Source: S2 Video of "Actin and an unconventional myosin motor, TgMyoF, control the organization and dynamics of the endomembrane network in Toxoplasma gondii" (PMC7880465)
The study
The authors fluorescently label organelles of the secretory pathway in the parasite Toxoplasma gondii, growing inside human foreskin fibroblasts, and film them live to test what the parasite cytoskeleton does in organelle positioning and vesicle transport.

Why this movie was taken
It compares one marker under three conditions. RH strain parasites express EmGFP-Rab6, a small GTPase tagged with a green fluorescent protein and shown in greyscale; it labels a membrane compartment and small vesicles. Left: untreated (the matching figure calls the control DMSO). Centre: 2 µM cytochalasin D for 60 minutes, to depolymerise actin filaments. Right: oryzalin for 18 hours, which blocks formation of new microtubules. Live widefield imaging at 37°C, 10 frames per second, played back at 60. The file has 601 frames but only about 301 distinct ones, so the real time per file frame is unsure; no clock is printed. The left panel is black in the last frame. Parasite outlines and nuclei are not separately labelled. Scale bar 5 µm.

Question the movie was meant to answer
How do the shape, position and movement of Rab6-labelled structures compare between the three conditions?

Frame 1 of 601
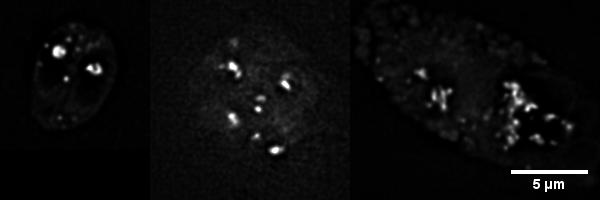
Toxoplasma tachyzoites divide inside a vacuole in the host fibroblast, and each normally keeps a single Golgi just apical to its nucleus, from which cargo leaves for the rhoptries, micronemes, dense granules and plasma membrane. Rab6 cycles on and off membranes around the Golgi and, from other work, has been linked to retrograde traffic from post-Golgi granules. The experiment asks which filaments hold this compartment together and move its vesicles: actin, probably through a myosin such as MyoF, or microtubules, which in this parasite lie mostly under the pellicle and also drive daughter budding.

In the untreated vacuole, Rab6 is concentrated in two compact bodies, one rounded and one curved like a cup, probably one per parasite, with several separate puncta that fit vesicles. After cytochalasin D, Rab6 still occupies several compact bodies alongside smaller spots, so an hour without actin filaments has not dispersed it; higher background could hide faint vesicles here. After oryzalin, Rab6 sits in many small pieces clustered around dark areas that may be nuclei, inside one large, faintly outlined mass. That fits growth and organelle duplication without orderly daughter budding, rather than simple Golgi fragmentation; in other work oryzalin lets the parasite's centrosomes split but disorganises the daughter scaffold (PMC12421850). Movement cannot be judged from one frame.

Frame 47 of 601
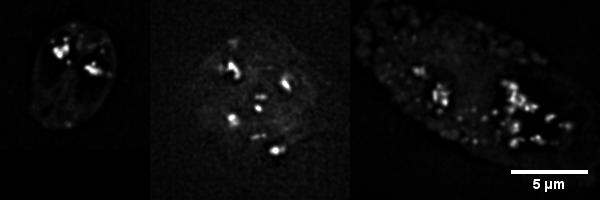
Untreated parasites remodel the Rab6 compartment within seconds, if the stated frame rate holds, while keeping it in place. The rounded body opens into a lobed, V-shaped cluster and the cup flattens into an elongated one, so those first shapes were only momentary. A punctum between them travels about 1 µm to the first body and reaches its edge; a spot there later separates again. This looks like a vesicle docking and another budding, though fusion cannot be confirmed and focus may contribute. Another spot appears briefly at the opposite end of the vacuole, then fades.

Without actin filaments, the large Rab6 bodies stay put and change less: one hooked body becomes clearer and a small spot stretches into a pair. That is consistent with actomyosin driving much of the remodelling, but the noisier background hides faint carriers.

After oryzalin, the clusters hold their positions while their pieces rearrange. A punctum leaves the base of the large cluster and travels about 2 µm in a nearly straight line, dimming midway, at roughly 1.2 µm per second. So a carrier can make a long, directed run without new microtubules.

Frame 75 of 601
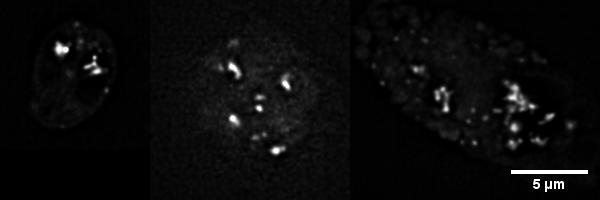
Untreated parasites keep exchanging Rab6 membrane over a very short range while both large bodies stay anchored. Two puncta flanking the first body draw into it, and it compacts. A punctum leaves the second body, lingers about half a micrometre away, then comes back as that body splits in two; by the end a thin bridge links it to one piece. That suggests tubules forming and rejoining as well as free vesicles, although structures overlapping in depth could look the same. Another punctum slides roughly 1 µm along the parasite's edge, away from these bodies, moving fastest at the end. Such directed travel suggests motor transport, but Rab6 alone cannot identify the track.

Without actin filaments, the large bodies barely change, and only the faint pair and one body's outline shift slightly, so the contrast in remodelling persists.

After oryzalin, an outlying fragment puts out a bead that comes free and travels about 1.5 µm, passing an oval piece beside the large cluster. The large cluster then extends a short strand whose tip detaches and ends against that oval piece, as if membrane were handed across. The smaller cluster opens into a looser, ladder-like group. Tubule extension, release and transport therefore all continue without new microtubules.

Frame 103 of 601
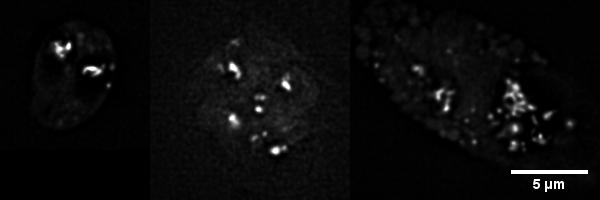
Untreated parasites repeatedly release Rab6 membrane and draw it back, so the splitting seen earlier was temporary. At the second body, the bridge breaks, its punctum hovers nearby, and then a knob rises from the body to meet it. The two become an upright spike that quickly collapses into one arched body. A rounded lobe of the first body similarly detaches, then regains a bridge. This strengthens the case for tubules or vesicles being recaptured, although an unseen thin tether or tilting membrane could also explain it.

The punctum at the parasite's edge stops and drifts back about half a micrometre, so its earlier run was not sustained. Another appears at the opposite end, moves inward by up to 1 µm and fades, probably leaving focus.

Without actin filaments, the bodies hold their shapes, with only slight shifts in faint spots. After oryzalin, the large cluster loosens into a mesh and nearby fragments rearrange, while a lone punctum crosses the open cytoplasm beside the smaller cluster, covering almost 1.7 µm in a steady direction. Neither local remodelling nor a directed run requires new microtubules.

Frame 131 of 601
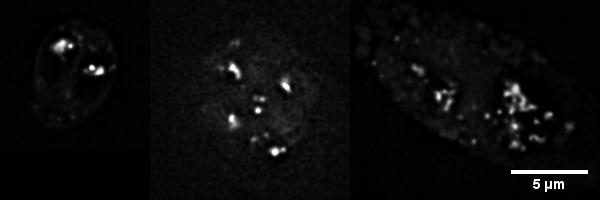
Untreated parasites again shed Rab6 membrane and take it back, now through a beaded intermediate. The arched second body breaks into a row of beads, and the end bead separates across a clear gap. It then appears to rejoin, and by the end a bright round bead sits on the body's upper side. A tubule pinching into beads would look like this, though overlap in depth remains possible. The first body compacts while keeping a knob, which nearly detaches at the end.

The punctum at the parasite's edge resumes its run, covering almost 1 µm away from the bodies before dimming and disappearing. The earlier reversal was therefore a pause, not the end of its transport. Repeated runs along one path favour a motor on a track over free diffusion.

Without actin filaments, the bodies stay nearly unchanged apart from one slightly altered outline, and no comparable run appears. After oryzalin, the large cluster's mesh closes up and neighbouring fragments change shape, but their movements stay local.

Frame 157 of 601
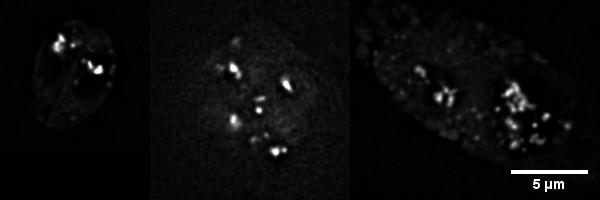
Untreated parasites keep sending Rab6 membrane out from the anchored bodies, but the carriers rarely get far. At the second body, the dim end bead brightens and separates by about half a micrometre, forming a row with the middle bead. It edges outward, then dims and moves back as the middle bead stretches into a short rod toward it. A tubule extending to recapture its own fragment would produce this, though focus changes could contribute. The first body splits into two stacked lobes that stay joined, while its former knob, now clearly detached, dims nearby. A punctum sharpens at the parasite's edge, slides about 0.4 µm along it away from the compartments and vanishes, probably leaving the focal plane.

Without actin filaments, the large bodies again hold still; the faint paired spots merge into a small bar, so slight local change persists. After oryzalin, pieces around the large cluster rearrange, and the outer of two puncta beside it moves about 0.6 µm farther off and dims while the inner one stays. Another punctum slides about 1.2 µm along the margin of the mass, speeding up at the end, so directed movement continues without new microtubules.

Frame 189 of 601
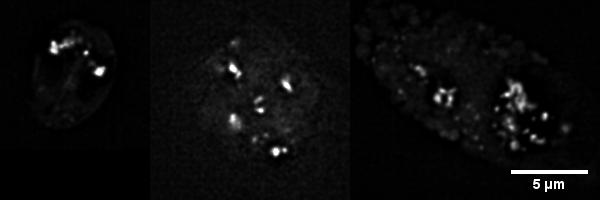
Untreated parasites now show the clearest tubule-to-vesicle sequence so far. At the second body, the short rod joins the main mass, narrows into a stalk with a bright bead at its tip, and the bead then comes free. It moves out to a little over 1 µm from the body's centre and stays separate, while the body rounds up and a faint remnant lies between them. This fits a Rab6 tubule being drawn out, perhaps by a motor, and pinched off, though a dim tether could remain.

The first body grows a side knob, then a beaded strand about 1.5 µm long reaching toward the other parasite's compartment. Hazy membrane was already there, so part of the strand may have come into focus rather than grown.

Without actin filaments, no comparable tubule appears; the small bar tilts slightly beside its neighbouring spot. After oryzalin, the smaller cluster becomes more ring-like and the large one elongates as nearby fragments rearrange locally.

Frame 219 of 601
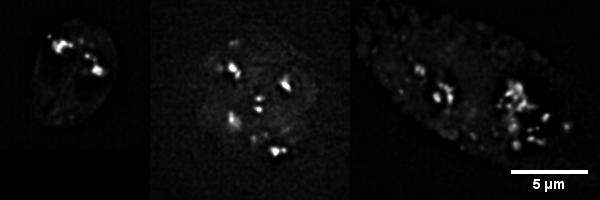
Untreated parasites now take back much of the Rab6 membrane they had extended, while one small carrier travels away. The first body's beaded strand shortens to a knob, consistent with tubule retraction, though its hazy far end may simply have left focus. The bead from the second body goes no further. It drifts slightly back, the body stretches a horn toward it, and a thin, beaded bridge then lies between them, which weakens the earlier reading of complete release. A hidden tether or recapture fits better.

A dim punctum appears near the apparent boundary between the parasites and travels about 1.1 µm toward the opposite end of the vacuole. It slows before disappearing. This steady direction again suggests a motor on a track.

Without actin filaments, the bodies hold still; the bar rounds up, leaving two distinct spots, and no comparable run is visible. After oryzalin, the smaller cluster's ring opens into a rounded piece beside a chain, and fragments near the large cluster stretch and shift locally. A dim punctum also runs about 1.4 µm along the margin of the mass at a similar speed, so marginal traffic survives there.

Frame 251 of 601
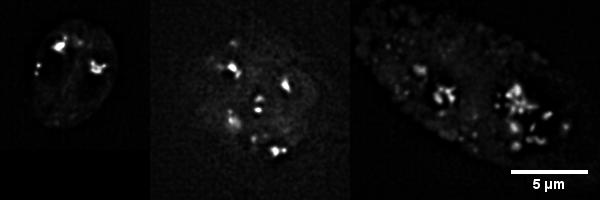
Untreated parasites now send a Rab6 carrier farther than any seen so far in that vacuole. A punctum beside the first body pauses, dimming, then runs nearly 2 µm along the parasite's edge, away from the compartment. By the end two puncta lie in line there. A faint spot just behind the leader suggests a second carrier following, though one carrier could have split. The pause, followed by a run in a steady direction along the cell margin, supports motor transport. Cortical microtubules also lie there, so position alone does not point to actin.

The first body retracts its knob and compacts before putting out a new small bud. The second body opens into a cup with two beaded arms while its nearby bead drifts closer and fades, consistent with recapture or loss of focus.

Without actin filaments, the bodies stay put, but one blurs and a small bead slowly comes to stand about half a micrometre off it, so some outgrowth or focal change persists. After oryzalin, the smaller cluster's chain and rounded piece become a more lobed group. A dim punctum runs about 0.9 µm along the margin of the mass, stops, then drifts part of the way back, a shorter version of the untreated run.

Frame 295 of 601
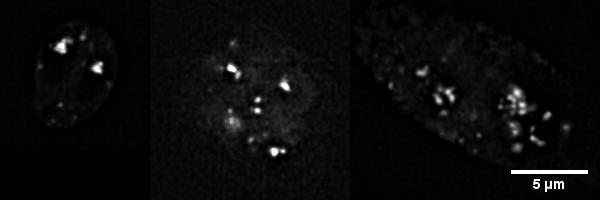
Parasites with microtubule formation blocked can still draw Rab6 membrane into thin processes. After oryzalin, a punctum had sat apart from the large cluster; a strand roughly 0.8 µm long then links them, and it shortens and fades to a bead with a dim connection. This looks like a tubule extending to capture a vesicle, or a faint tether coming into focus. Just below, one piece becomes two-lobed while nearby fragments rearrange. Elsewhere a punctum moves about 1 µm toward the smaller cluster and fades, so transport continues alongside tubulation without newly formed microtubules.

In untreated parasites, the two carriers on the cell margin close up into one bright spot, which pauses and dims; a dim punctum then runs about 1.2 µm farther along the same margin, probably one of them continuing, though its identity is uncertain. Behind it another punctum sharpens closer to the compartment and stays. The second body sheds two beads toward the other parasite, then compacts as they dim or rejoin. The first body lifts a knob that briefly separates. Another spot at the opposite end stays put.

Without actin filaments, the bodies again hold their positions, and the bead beside one of them stays about 0.6 µm off it.

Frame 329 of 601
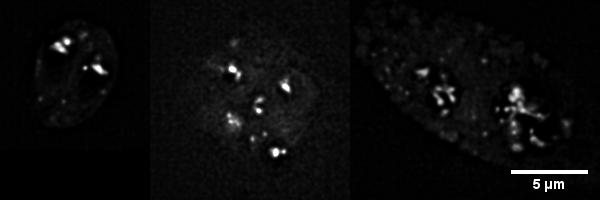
Parasites with microtubule formation blocked now link two separate Rab6 pieces across more than 1 µm, their most extensive remodelling so far. After oryzalin, an oval piece beside the large cluster holds its place at first, then flattens and stretches inward while the cluster puts out an arm toward it. By the end one tapering strand, about 1.5 µm long, joins them. Growth from both sides fits tubules meeting, though contact without fusion, or a dim tether coming into focus, remains possible. On the cluster's opposite side a fork of thin strands rearranges, and a bead appears beside it and shifts outward. This strengthens the view that tubule extension does not need new microtubules; stable ones may survive.

In untreated parasites, the second body releases a bead that stalls about 1 µm away as the body lengthens, then lifts another that dims close by, and the first body splits into two lobes. Along the margin one carrier pauses, while a farther one drifts back about 0.4 µm, then runs about 0.7 µm outward again, so the same carrier can reverse.

Without actin filaments, the large bodies stay fixed; only the central pair bends into a hook.

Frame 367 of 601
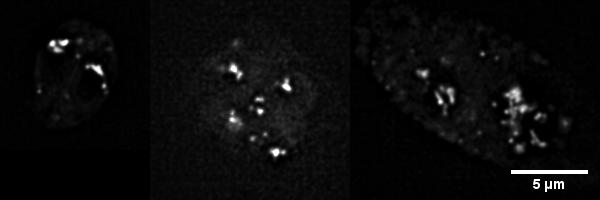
Untreated parasites now send Rab6 membrane out from the opposite side of an anchored compartment. The second body's stalled bead dims and is lost, perhaps recaptured. Meanwhile its other tip swells into a bead that separates and moves about half a micrometre toward a marginal punctum, without merging. A thin strand behind it suggests the bead may still be tethered to a tubule. The body later puts out a bud on the original side, so export has no single fixed exit. The first body rearranges through three lobes, a ring and an arch. Along the far margin, a punctum moves back toward the compartments, then reverses, so marginal traffic runs both ways.

Without actin filaments, the large bodies hold still; the central hook separates into two spots again, and the bead beside one body creeps slightly closer to it.

After oryzalin, the 1.5 µm bridge breaks early and the oval piece stands apart again, so the contact was transient, not a lasting fusion. A punctum appears above the large cluster and runs about 1.1 µm away from it, at roughly 1.3 µm per second, toward another that stays almost still, then slows before reaching it. This is a clear directed run without new microtubules. The smaller cluster tightens.

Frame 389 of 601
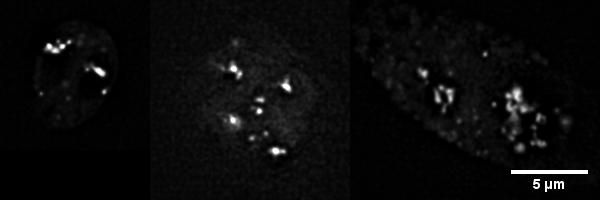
Untreated parasites draw one lobe of the first Rab6 body into a beaded chain. The lobe stretches outward, resolves into two beads that briefly stand clear of the body, then lies against it again as a continuous row, with a small extra bud beside it. A tubule constricting and being recaptured fits, though membrane tilting through focus could mimic it.

A punctum lying between the two compartments sets off along the space between the bodies. It comes level with the tip of the second body's bud, so that the two briefly form a row, but it is not captured: it carries on past, dimming, and covers about 2 µm toward the opposite end of the vacuole. The bud meanwhile shortens on its own, leaving one bead at the body's tip. So a carrier can pass close to a compartment without joining it. On the opposite side, the bead that seemed tethered moves nearly half a micrometre farther along the margin to where a dimmer punctum sat, leaving one visible spot. The clear gap behind it now favours release, and the two carriers may have merged or overlapped.

Without actin filaments, the bodies stay fixed, and one merely loses a small knob. After oryzalin, the smaller cluster opens into a ring and the fork beside the large cluster breaks into beads, still locally.

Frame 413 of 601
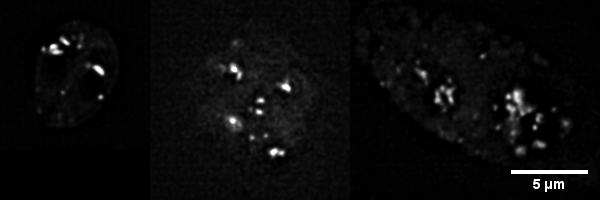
Untreated parasites now cut part of an anchored Rab6 compartment loose while carriers leave along the cell margin. On the first body, the two beads at the end of the chain fuse or overlap into a short arm. It separates, becomes a two-lobed piece and ends as a rod about half a micrometre clear of the main mass. A bead also pulls away from the opposite end, so the body divides into at least three pieces. Tubule scission fits, though earlier splits reversed.

The far-margin punctum runs about 0.8 µm away from the first body, then slows and dims. The one beside the second body creeps about 0.4 µm farther away, as a single spot, which supports its release. The second body's strand lengthens briefly, then shortens and dims, consistent with retraction or defocus.

Without actin filaments, the bodies stay fixed and one merely regains a distinct second lobe. After oryzalin, the smaller cluster's ring breaks into a looser group, and remodelling again stays local.

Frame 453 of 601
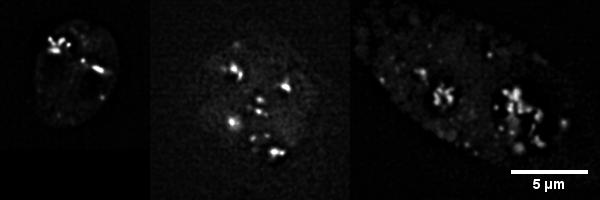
Untreated parasites reverse most of the previous split, so the apparent cutting loose was temporary. At the first body, the freed rod briefly resolves into two beads, then bends into an arch reaching back to the main mass, while the bead on the other side rejoins as an arm. By the end a bead separates from the arch's outer end. A carrier meanwhile makes a round trip at the second body. A punctum appears off the tip of its hazy strand, runs about 1 µm toward the apical end, turns, and comes back about 1.5 µm to a spot just off the body's tip, joined by a faint strand. The nearly straight return, at about 1.5 µm per second, fits motor transport that can reverse, with delivery to the same compartment, although one punctum could have replaced another at the turn. A dim punctum in the middle of the vacuole drifts back toward the compartments and fades; the marginal one beside the second body stays put.

After oryzalin, separate pieces beside the large cluster join into a curved strand about 2 µm long, which then breaks into beads. This longest link so far again implies that tubulation does not need new microtubules.

Without actin filaments, the bodies remain fixed, with only faint changes nearby.

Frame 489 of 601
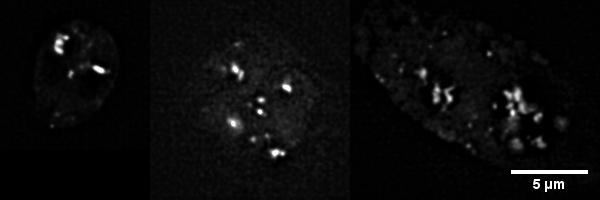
Untreated parasites send Rab6 carriers through the space between the two anchored compartments. The bead from the first body's arch briefly rejoins it. A faint punctum then appears beyond the arch and seems to move about 1 µm to the second body's strand, where it disappears. If it is one carrier, the two bodies may share cytoplasm, as in a single dividing parasite, which would weaken my one-per-parasite reading. The strand meanwhile lengthens, and a bead appears clear of its tip, nearly 2 µm from the second body. A second bead follows, and the two end as one short rod, suggesting pinching off followed by fusion or overlap. The first body splits into three, then compacts into a column with a side bead. A punctum slides about half a micrometre along the far margin and slows.

Without actin filaments, the bodies remain fixed. After oryzalin, the 2 µm beaded strand disappears, leaving separate fragments, and the smaller cluster opens into two halves, so remodelling persists but stays local.

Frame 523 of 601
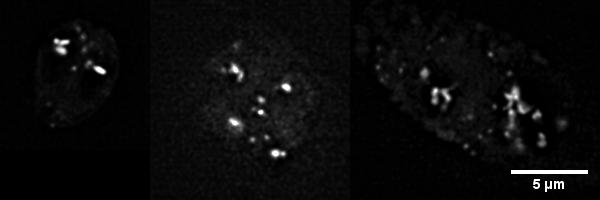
Untreated parasites pull back much of the Rab6 membrane extended between the compartments, while one detached carrier stays out. The short rod rounds into a single bead, then shifts about 0.4 µm and stops, consistent with a carrier compacting after release. The second body's strand shortens to a dim knob beside it, which fits retraction, though focus could contribute. By the end, faint puncta line up from that knob toward the vacuole margin. They could be carriers sharing a track or beads on a faint tubule; none makes a clear run. The first body opens from a column into a fork, whose arms then flatten over its base. A second far-margin punctum appears abruptly, barely moves and fades, so it probably crossed the focal plane.

After oryzalin, the smaller cluster's halves rejoin as an arch with a thin process, and a beaded strand links the large cluster to a neighbouring fragment, further evidence that tubulation persists.

Without actin filaments, the bodies stay fixed.

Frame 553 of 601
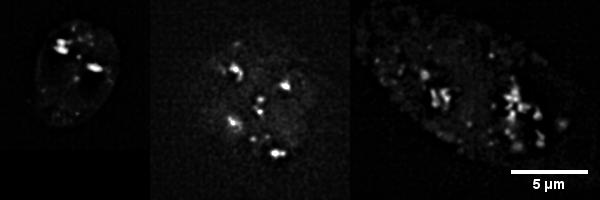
Untreated parasites now send two Rab6 carriers in opposite directions through the space between the anchored compartments. The bud on the second body draws back until the body is one compact ellipse. A faint spot then appears beside it, brightens, and moves about 0.9 µm toward the opposite end of the vacuole, slowing at the end. It may have been released from that bud or have risen into focus. Meanwhile the detached carrier moves about 0.8 µm toward the gap between the two bodies, then stops. Opposing, nearly straight paths argue against drift and fit bidirectional motor transport, though the track remains unidentified.

The first body extends an arm whose tip separates as a bead and partly reconnects. The puncta lined up toward the margin become a small, hazy cluster without a run, which fits locally rearranging membrane better than vesicles following a track.

Without actin filaments, the bodies stay fixed, with slight outline changes. After oryzalin, the smaller cluster's arch fills in, then opens into two pieces, and a fragment near the large cluster grows a thin process, all locally.

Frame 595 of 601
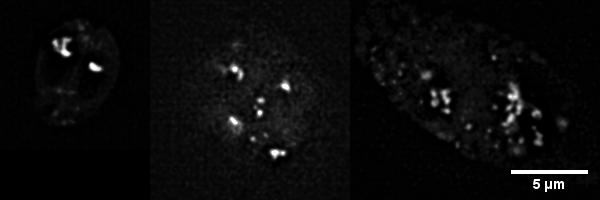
Untreated parasites again move Rab6 carriers directionally while both large compartments stay anchored. The carrier heading for the opposite end of the vacuole covers about another 1.2 µm, slows, then stops for a while. By the end, a faint crosswise strand with two spots lies there, so it may have stretched, split or met a neighbour. The one between the bodies jitters, then moves on about half a micrometre in its earlier direction, toward the apical end, and fades, by defocus or capture. The first body's bead rejoins its arm, then the body opens into three arms on one base, one almost detached. The second bends slightly, then shortens.

Without actin filaments, the bodies stay fixed with only minor outline changes. After oryzalin, the smaller cluster breaks into beads and the large one narrows into a column, while a punctum runs about 1.2 µm along the far margin of the mass.

Across the movie, actin loss coincides with near-stillness, whereas blocking new microtubules leaves fragmented, scattered membranes that still remodel and still send carriers on directed runs of 1–2 µm. This suggests that remodelling and carrier movement depend mainly on actin. One vacuole per condition and a noisier cytochalasin panel limit that conclusion, and surviving microtubules could still contribute.

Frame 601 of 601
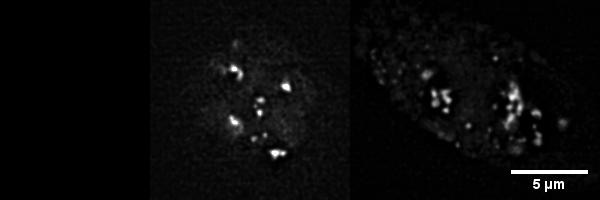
Untreated parasites are still reshaping Rab6 membrane in the last few images before their recording ends. The faint crosswise strand at the opposite end of the vacuole resolves into separate spots, leaving two about 1 µm apart. They draw away from each other: one shifts about 0.2 µm farther from the compartments, the other about a quarter of a micrometre back toward them. This makes separate carriers, or a carrier that split, likelier than one continuous stretched tubule. The first body's hooked arm straightens and its side arm looks better joined to the base, so the three-armed form becomes a V. The second body hardly changes. The signal then disappears all at once, outline included, because that recording stops, not because Rab6 leaves its membranes.

Without actin filaments, and after oryzalin, no change exceeds the flicker between images. An interval this brief cannot separate those two conditions, so the contrast between them still rests on the earlier, longer record.

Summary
Rab6 marks Golgi-associated membrane and vesicles that sort cargo in *Toxoplasma*. If each distinct image took 0.1 s, the movie spans about 30 s, but this timing is unsure, so I cite file frames.

In the untreated vacuole, two large Rab6 bodies stayed anchored while continually changing shape. They put out lobes and beaded strands that often rejoined (frames 103–219 and 413–453), consistent with tubules being drawn out, pinched and recaptured. Small carriers ran 1–2 µm along the parasite margin, with pauses and reversals (frames 75–131, 227–277, 303–367). Others crossed the space between or beyond the bodies (frames 367–389, 421–453, 537–571), at about 1–1.5 µm per second if the frame rate holds.

After cytochalasin D, compact bodies persisted almost motionless from frame 1 to 601. No spot made a directed run above about 0.4 µm; the largest slow change was a bead that stood about 0.6 µm off one body and later rejoined it (frames 217–373).

After oryzalin, Rab6 lay in fragmented clusters inside one large mass. The clusters kept their general positions but rearranged throughout, forming transient strands up to about 2 µm long (frames 329, 445). Single puncta also made straight runs of 1–2 µm at similar speeds (frames 1–37, 47–69, 75–103, 191–213, 351–367).

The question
The movie answers partly. Shape: Rab6 bodies are compact but changeable in untreated parasites, compact and nearly fixed without actin filaments, and fragmented but changeable after oryzalin. Over about 1.4 s the Rab6 pattern stays most similar to itself after cytochalasin D (correlation 0.93, against 0.75 untreated and 0.81 with oryzalin). Position: large structures stay put in all three; oryzalin leaves many pieces around dark, possibly nuclear areas, though this was already so at frame 1. Movement: directed runs occur in untreated and oryzalin-treated parasites, less often per spot after oryzalin, and are absent after cytochalasin D. The untreated runs were still detectable when judged with the cytochalasin panel's stricter threshold and added noise, so noise alone is an unlikely explanation, although very faint carriers could be missed. The movie supports actin-dependent remodelling and transport, in line with cytochalasin D confining Rab11A vesicles in other work (PMC7255593). One vacuole per condition, unequal treatment times and unlabelled parasite outlines prevent a firm conclusion. Surviving microtubules are not excluded, because the cortical ones are unusually stable (PMC6344517).

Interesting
1. Untreated Rab6 bodies repeatedly take back the membrane they release (frames 103, 219), and one carrier ran out about 1 µm and came back to the same body (frames 421–453), while another passed a bud without joining it (frames 367–389). Many apparent vesicles may be tethered tubule tips, or return as retrograde carriers. Moderate confidence, because focus could mimic recapture. Fast volumetric or super-resolution imaging, plus photoactivating one body, would test it.

2. Untreated carriers pause and reverse along the margin (frames 131, 251, 303–367). They could use cortical microtubules, actin, or both, with opposing motors or mixed filament polarity; MyoF also drives an actin flow at the parasite periphery (PMC13120683), so a marginal path does not exclude actin. I am fairly sure of the runs, less sure of each carrier's identity. Two-colour imaging with an actin chromobody and tubulin, and tracking after MyoF depletion, would help.

3. Oryzalin-treated parasites have fragmented Rab6 yet still form long, transient strands (frames 329, 445) and long runs (frames 1–37, 351–367). Shape and number of Rab6 pieces may therefore depend on orderly budding, while motility does not need new microtubules. Moderate confidence in the runs, lower in the cause. Combining oryzalin with cytochalasin D would test whether actin drives them, and brief oryzalin treatment before division fails would separate direct effects from failed budding.

